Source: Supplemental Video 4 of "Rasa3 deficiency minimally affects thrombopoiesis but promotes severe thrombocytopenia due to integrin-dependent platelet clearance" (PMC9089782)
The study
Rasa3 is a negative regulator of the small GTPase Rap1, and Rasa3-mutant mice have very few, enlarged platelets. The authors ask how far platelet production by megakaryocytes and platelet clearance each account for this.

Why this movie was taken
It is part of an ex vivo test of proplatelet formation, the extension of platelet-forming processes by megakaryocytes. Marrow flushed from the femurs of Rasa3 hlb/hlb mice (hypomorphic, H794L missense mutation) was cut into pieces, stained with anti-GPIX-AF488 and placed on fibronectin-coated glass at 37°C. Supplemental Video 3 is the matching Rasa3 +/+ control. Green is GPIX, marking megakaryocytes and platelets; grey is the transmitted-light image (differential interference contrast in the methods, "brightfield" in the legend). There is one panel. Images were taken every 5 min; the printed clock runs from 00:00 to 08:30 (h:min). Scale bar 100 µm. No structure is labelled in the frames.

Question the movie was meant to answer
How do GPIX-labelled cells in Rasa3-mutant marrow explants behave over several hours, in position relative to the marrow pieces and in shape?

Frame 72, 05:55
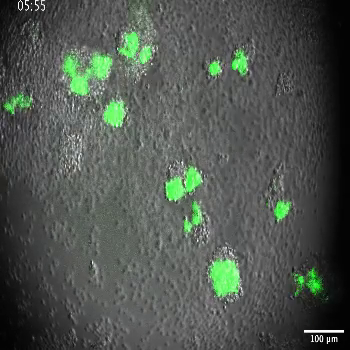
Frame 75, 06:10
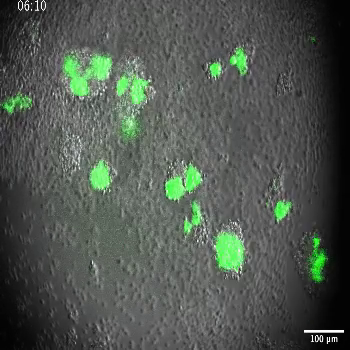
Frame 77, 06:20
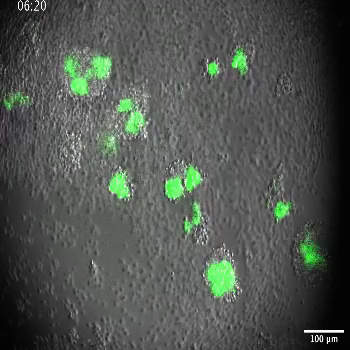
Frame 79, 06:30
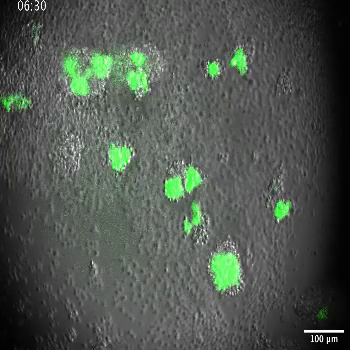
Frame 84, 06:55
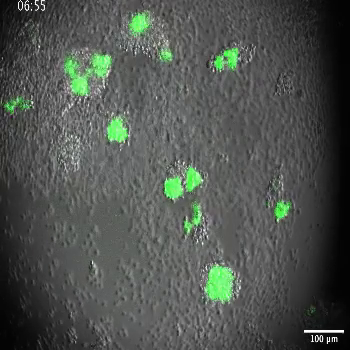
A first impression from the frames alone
A necked, bulb-tipped process forms, reaches toward the neighbour, and the two masses meet within about 10 min. Frames show the lobe becoming a process about 30 µm long with a thin neck and swollen tip at 06:45; by 06:55 the gap of about 25 µm is closed. The process appears before the approach, and the two masses move in opposite directions, which simple drift of both would not give. A thin neck with a bulb is a known early proplatelet shape, so this may be an aborted proplatelet. It may also be an adhesive tether pulling two megakaryocytes together, or a loosely attached cell swinging round (inference). It is the only process of this kind clearly visible in the movie.

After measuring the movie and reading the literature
A cell process precedes joining of two patches
In one Rasa3-mutant marrow film, a platelet-precursor patch pushes out a short, swollen-ended arm toward a loosely lodged neighbour and the two come together within the next five minutes, but this happened once in two reaches and the film cannot show whether the arm did the pulling.

What cannot be tested comes first. There is one film of the mutant, one frame every five minutes, one surface label and 5 µm colour resolution. Whether the arm contains microtubules, touched its neighbour or exerted force cannot be settled.

What is seen is real. One megakaryocyte patch grows a side arm over about 25 minutes. It points left at frame 81, is about 35 µm long with a narrower neck and swollen tip at 82, and points at the small neighbour at 83. Fluorescence and transmitted light agree, the anchored pieces elsewhere are still and no frames repeat. At 83 the tip is about one colour block, 5 µm, from the neighbour. At 84 the patches touch. They part slightly at 86-87 and then stay together to the end.

The count is small: two reaches, one join. An earlier lobe came to within 7.9 µm at frame 43 and nothing followed. So the first reader's 'only process' is wrong, and near approach is not sufficient. 'Opposite directions' is half right. The small mass moves 20 µm for good; the large one recoils for one to two frames and largely returns. The small mass was never firmly placed, having floated in at about frame 11.

Ordinary causes remain stronger for the join. Loose pieces move far between frames, and in the control a composite body turns freely and a pair joins with no visible arm. I therefore give an active pull by the arm about one chance in four, and the wider idea that such arms build clusters 0.12.

The arm itself is best read as a short thick process, perhaps an early or aborted proplatelet. That is unsurprising: the paper scores about 19% proplatelet-forming cells in this mutant assay, Fig. 1C shows thick protrusions and two cells in contact, and Supplemental Video 2 contains a bulb-ended process in fixed marrow. Overactive αIIbβ3 gives short proplatelets with enlarged tips, Rasa3-dead explant cells adhere without finishing proplatelets, and megakaryocyte extensions in living marrow protrude and retract within minutes. What is left as new is only the order of events in one pair: reach, then join. Filming many pairs at 10-30 s, with and without talin1 or αIIbβ3, would show whether joins follow reaches more often than chance.

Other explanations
Identity of the arm: a separate small cell or platelet clump swinging on the patch (about 25%). For: bright discrete lobe from about frame 66; tip isolated at 83 at threshold 50. Against: continuous, tapering at thresholds 20-30. Fold or rotation of the patch seen edge-on (about 8%). For: outline and summed green change at 83-84. Against: steady growth over five frames with the rest of the patch still.
Cause of the join: flow, knock or rolling (within the 60%). For: the small mass floated in; the patch pivots at 84; a composite body in the control turns freely from frame to frame. Against: the pair had been steady for hours and other anchored pieces do not move. Adhesive tether that shortens (25%). For: timing, larger shift of the looser body. Against: as listed in the best explanation.
Field drift, splice or display artefact: under 3%, excluded by checks.

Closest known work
Nearest: PMC9089782 (source, opened). Same: mutant protrusions, contacting megakaryocytes and reduced proplatelets. Left as new: only the time order of one process and one join.
PMC4072513 (opened): Rasa3 catalytic-dead explants filmed every 10 min; released cells adhere, move less, never finish proplatelets. Same assay and gene; no joining in the passages read.
PMC3335122 (opened): overactive αIIbβ3 gives few, short proplatelets with enlarged tips. Same shape; human, single cells.
PMC6211653 (opened): megakaryocyte extensions protrude and retract over 20 min in living marrow; those over 3 µm are classed as large protrusions. Same dynamics; into sinusoids.
PMC8063926 (opened): large protrusions toward the sinusoid wall; fixed tissue.
PMC6494422 (abstract only): tethered neutrophils enter megakaryocytes; different partners.

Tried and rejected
First process detector missed the visible process: counts discarded. Second timed out. Third catches frame 82 but not 83: used only to show elongated shapes are common in the control; many hits are piece outlines. Join detector finds this event plus 7 other groups here and 10 in the control. The groups here that I viewed are a clump seen as two patches from frame 7, threshold flicker between pieces already touching, and a passing drifter; most control groups were not checked by eye, so no rate is claimed. Gaussian-mixture positions are unreliable while the arm is out (82-83). One film per genotype cannot support a genotype claim.

